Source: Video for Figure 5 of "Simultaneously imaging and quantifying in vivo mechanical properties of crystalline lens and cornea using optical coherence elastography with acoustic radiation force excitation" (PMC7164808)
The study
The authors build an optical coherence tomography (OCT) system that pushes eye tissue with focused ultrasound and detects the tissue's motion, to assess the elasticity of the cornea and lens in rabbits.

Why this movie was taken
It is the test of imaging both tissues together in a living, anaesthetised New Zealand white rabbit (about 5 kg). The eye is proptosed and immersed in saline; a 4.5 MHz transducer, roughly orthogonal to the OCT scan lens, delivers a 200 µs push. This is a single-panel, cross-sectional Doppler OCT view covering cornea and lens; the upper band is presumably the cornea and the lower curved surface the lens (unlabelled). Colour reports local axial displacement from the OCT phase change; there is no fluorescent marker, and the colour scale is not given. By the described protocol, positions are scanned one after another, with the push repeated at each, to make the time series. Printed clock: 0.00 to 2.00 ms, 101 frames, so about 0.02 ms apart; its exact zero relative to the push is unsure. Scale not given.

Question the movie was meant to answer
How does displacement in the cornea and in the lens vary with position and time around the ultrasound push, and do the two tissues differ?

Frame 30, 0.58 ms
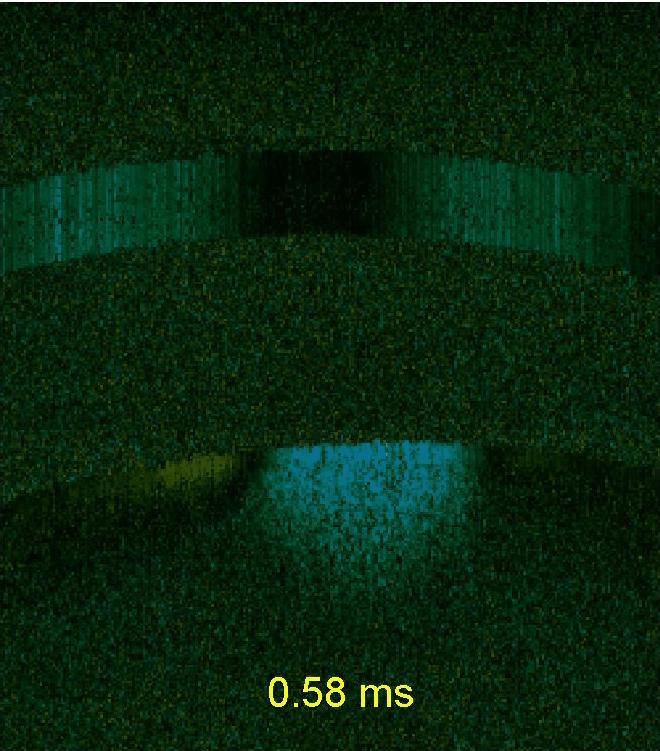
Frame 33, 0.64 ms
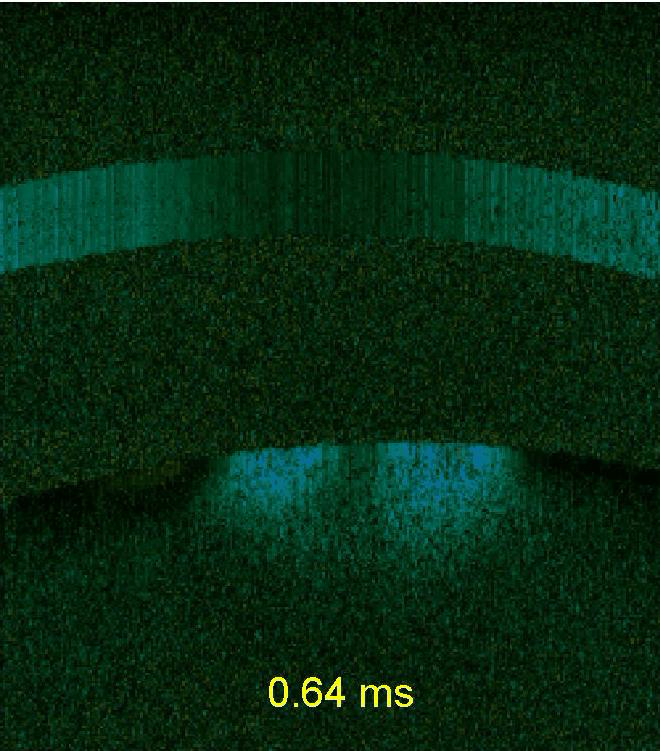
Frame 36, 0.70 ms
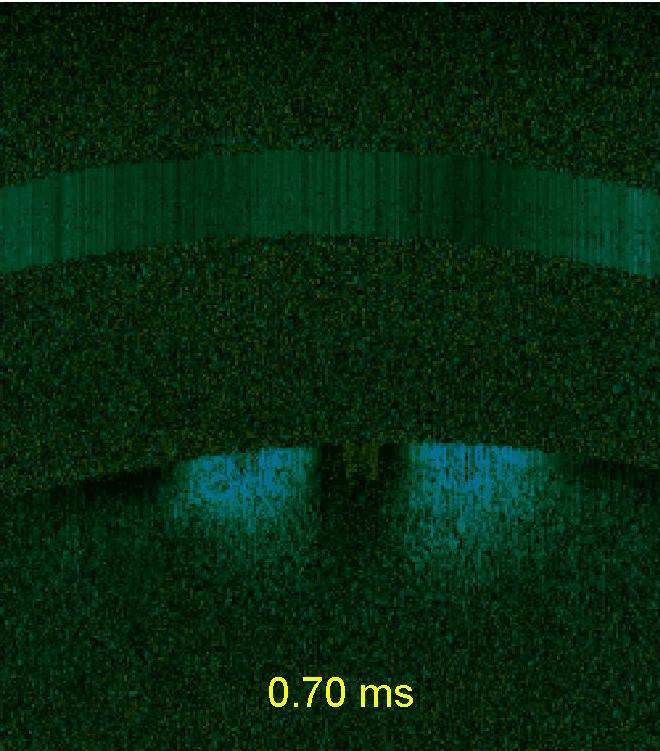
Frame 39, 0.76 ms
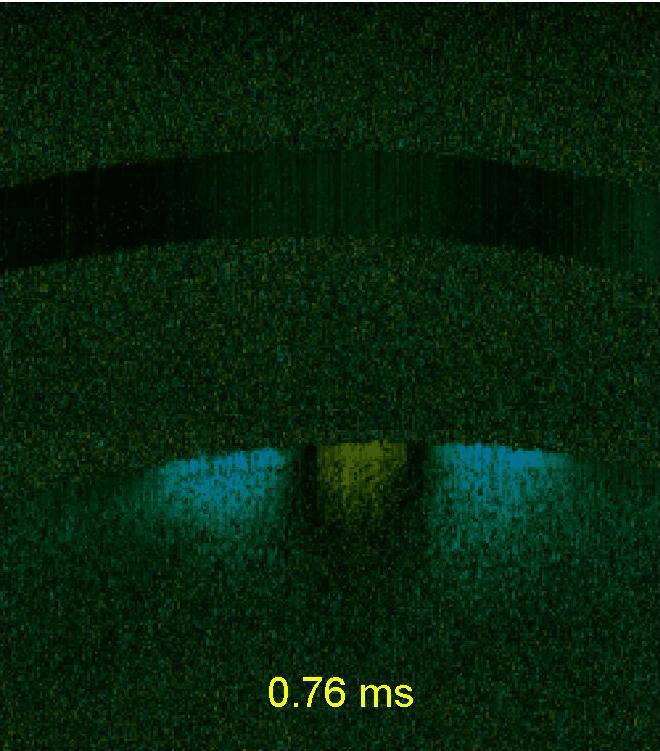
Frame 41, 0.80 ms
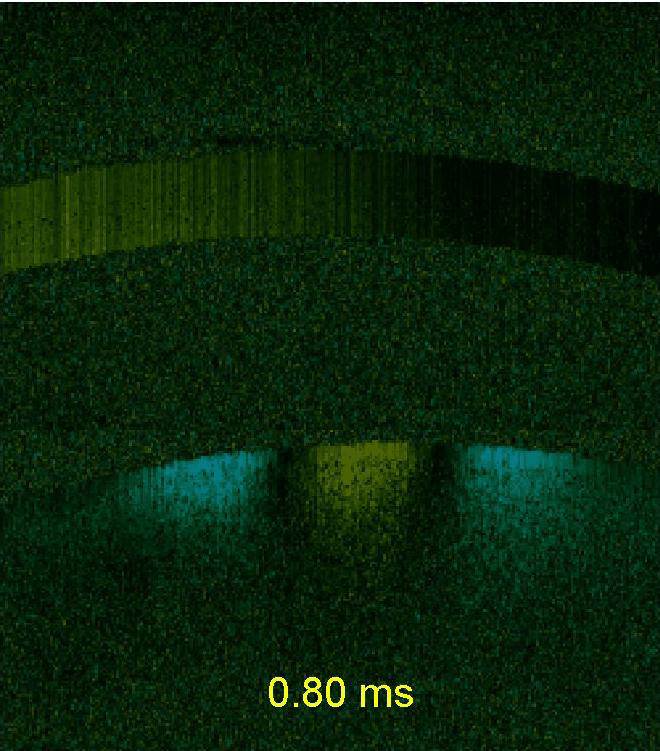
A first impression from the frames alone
The corneal swing grows for about 0.3 ms after the push has probably ended. Seen: corneal motion is modest in the first swing (0.40-0.46 ms), stronger after the first reversal (0.58-0.64 ms) and strongest near 0.84-0.90 ms, where opposite-sign streaks suggest the display limit is reached. If motion starts near 0.34 ms, a 200 µs push ends near 0.54 ms. Established: a single passive damped oscillator does not gain amplitude after forcing stops. Inference: energy may be arriving from elsewhere, for example waves refocused from the limbus, interference between vibration modes, or aqueous and lens recoil feeding the cornea. If the signal is phase change per frame, faster motion also looks stronger at equal displacement, which could explain part of the growth. The notes treat the sequence mainly as decaying ringing and do not raise this.

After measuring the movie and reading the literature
Rabbit cornea moves fastest after the push ends
In one recording of one rabbit eye tapped by a 0.2 ms ultrasound push, the cornea moved fastest about 0.3 ms after the push had probably ended; letting go accounts for part of this, but the last rise is more than a single springy structure gave in a simple model, and its cause was not tested.

What could not be tested comes first. There is no raw phase, trigger record, shorter push or limbal view, so cause is untested. The pattern is counted in one recording of one eye; 0 of 5 corneal kymographs from another rabbit (Fig. 7a, by eye) share it, and the other movie is lens only.

Within that recording the observation holds. In 5 of 5 corneal regions the signal is strongest at 0.84-0.92 ms, under 3 of 3 colour mappings. At left it goes from 0.06 to 0.11 to at least 0.15, then falls. The last rise is small at right (1.1-fold). Streaks at 0.86-0.88 ms fit phase wrapping, which hides amplitude.

The push had probably ended. Methods give A-lines 101-120; matching Fig. 3e to the movie gives about 0.34-0.54 ms, and first motion is at 0.36-0.38 ms. Fig. 3e's drawn box and Fig. 5's labels disagree slightly, so the end is 0.5-0.6 ms.

"Energy from elsewhere" is not required for all of it. Colour is phase change per step, a velocity. A 0.2 ms push is about half the fitted period, so letting go adds to the rebound: a simulated oscillator rises 1.7-fold, against 1.5-1.9 measured in 4 of 5 regions. It fails at the centre, which has no first swing, and falls short of the third swing in 5 of 5; two oscillators also fall short. That counts against the simplest version of my own explanation.

Displacement is less clear. Swing-to-swing change grows from the second to the third swing in 14 of 15 region-mapping combinations. Excursion from rest, under the main mapping, is largest at 0.76 ms in 5 of 5 regions (4 of 5 wrap-corrected), another mapping reverses this in the middle, and the integrals do not return to zero.

The first front runs outward, the second swing turns over almost together, later ones run outward from left of centre, and swing durations vary. Several bounded, dispersive components adding together would look like this (inference, 60%). No inward front came from the right; a sweep from the left or out of plane is not excluded. The lens rebound coincides with the corneal peak, so fluid coupling stays open. Opposite signs in lens flank and cornea argue against whole-eye motion.

Fig. 5e plots the bright band without comment. Nearest opened is PMC8962667: multi-component ringing that one oscillator cannot fit. What is left as new is velocity still rising after the push in a living cornea, in one eye.

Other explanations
Lens or aqueous recoil feeding the cornea (about 12%). For: lens-centre rebound peaks at 0.84-0.86 ms with the corneal peak; second swing near-simultaneous across the field. Against: one coincidence; the lens rebound is local.
Limbal return wave (about 10%). For: excess after the push; the second swing turns over slightly earlier at left, so a sweep from the left is not excluded. Against: no inward front from the right, later fronts run outward. Out-of-plane arrivals and the limbus are outside the view.
Velocity readout alone (about 5%). For: swings shorten; excursion from rest does not clearly grow under mapping A. Against: swing-to-swing displacement grows in 14 of 15 region-mapping combinations.
Display limit or wrapping creating the growth (<2%). Wrapping lowers the displayed peak; growth is also present at right, with few streaks.
Whole-eye or common-path motion (about 3%). Against: lens flank is cool at 0.86 ms while cornea is warm.
Push still on at 0.86 ms (<2%). Against: stated 200 us and Fig. 3e. No trigger record is available.
Remainder: none of these.

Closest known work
Nearest opened: PMC8962667 (passages), micro-air-pulse OCE in agar, silicone and beef. Same: several frequency components after the push; a single-oscillator fit leaves a residual (R2 0.845). Differs: hundreds of Hz, other samples. Left as new here: velocity still rising after a push in one in vivo cornea at about 2-5 kHz.
PMC4223913 (passages): modal model and OCT vibrography, five symmetric modes at 50-510 Hz with fluid coupling. Differs: steady sound drive.
PMC9637745 (passages): rabbit corneal resonances 360-460 Hz. Differs likewise.
PMC7645208 (passages): notes back reflection in the cornea-limbus-sclera transition. Differs: continuous 800 Hz drive.
PMC10494982 (passages): reverberant whole-globe OCE, 3 kHz bursts, relies on internal reflections. Differs: speed mapping only in the passages read.
PMC12395863 (passages): rabbit lens ARF safety; nothing found on corneal ringing.
PMC9900963, PMC10441437: search abstracts only, not opened.

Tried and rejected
Steady fall of displacement from the first swing: not found. Wrapping as source of growth: rejected. One oscillator with a 200 us push: roughly matches the first two swings in 4 of 5 regions, fails the centre, and misses the third swing in 5 of 5. Two oscillators sharing one push: better, still low. Inward front: zero-crossings in 40-px steps, none seen from the right, a left sweep not excluded. Common motion with the lens: opposite signs at 0.86 ms. Limits: um values rest on an eye-read colour bar; the phase interval (10 or 20 us) is unsure; mapping B weakens early swings, mapping C drifts most; excursion from rest depends on mapping.

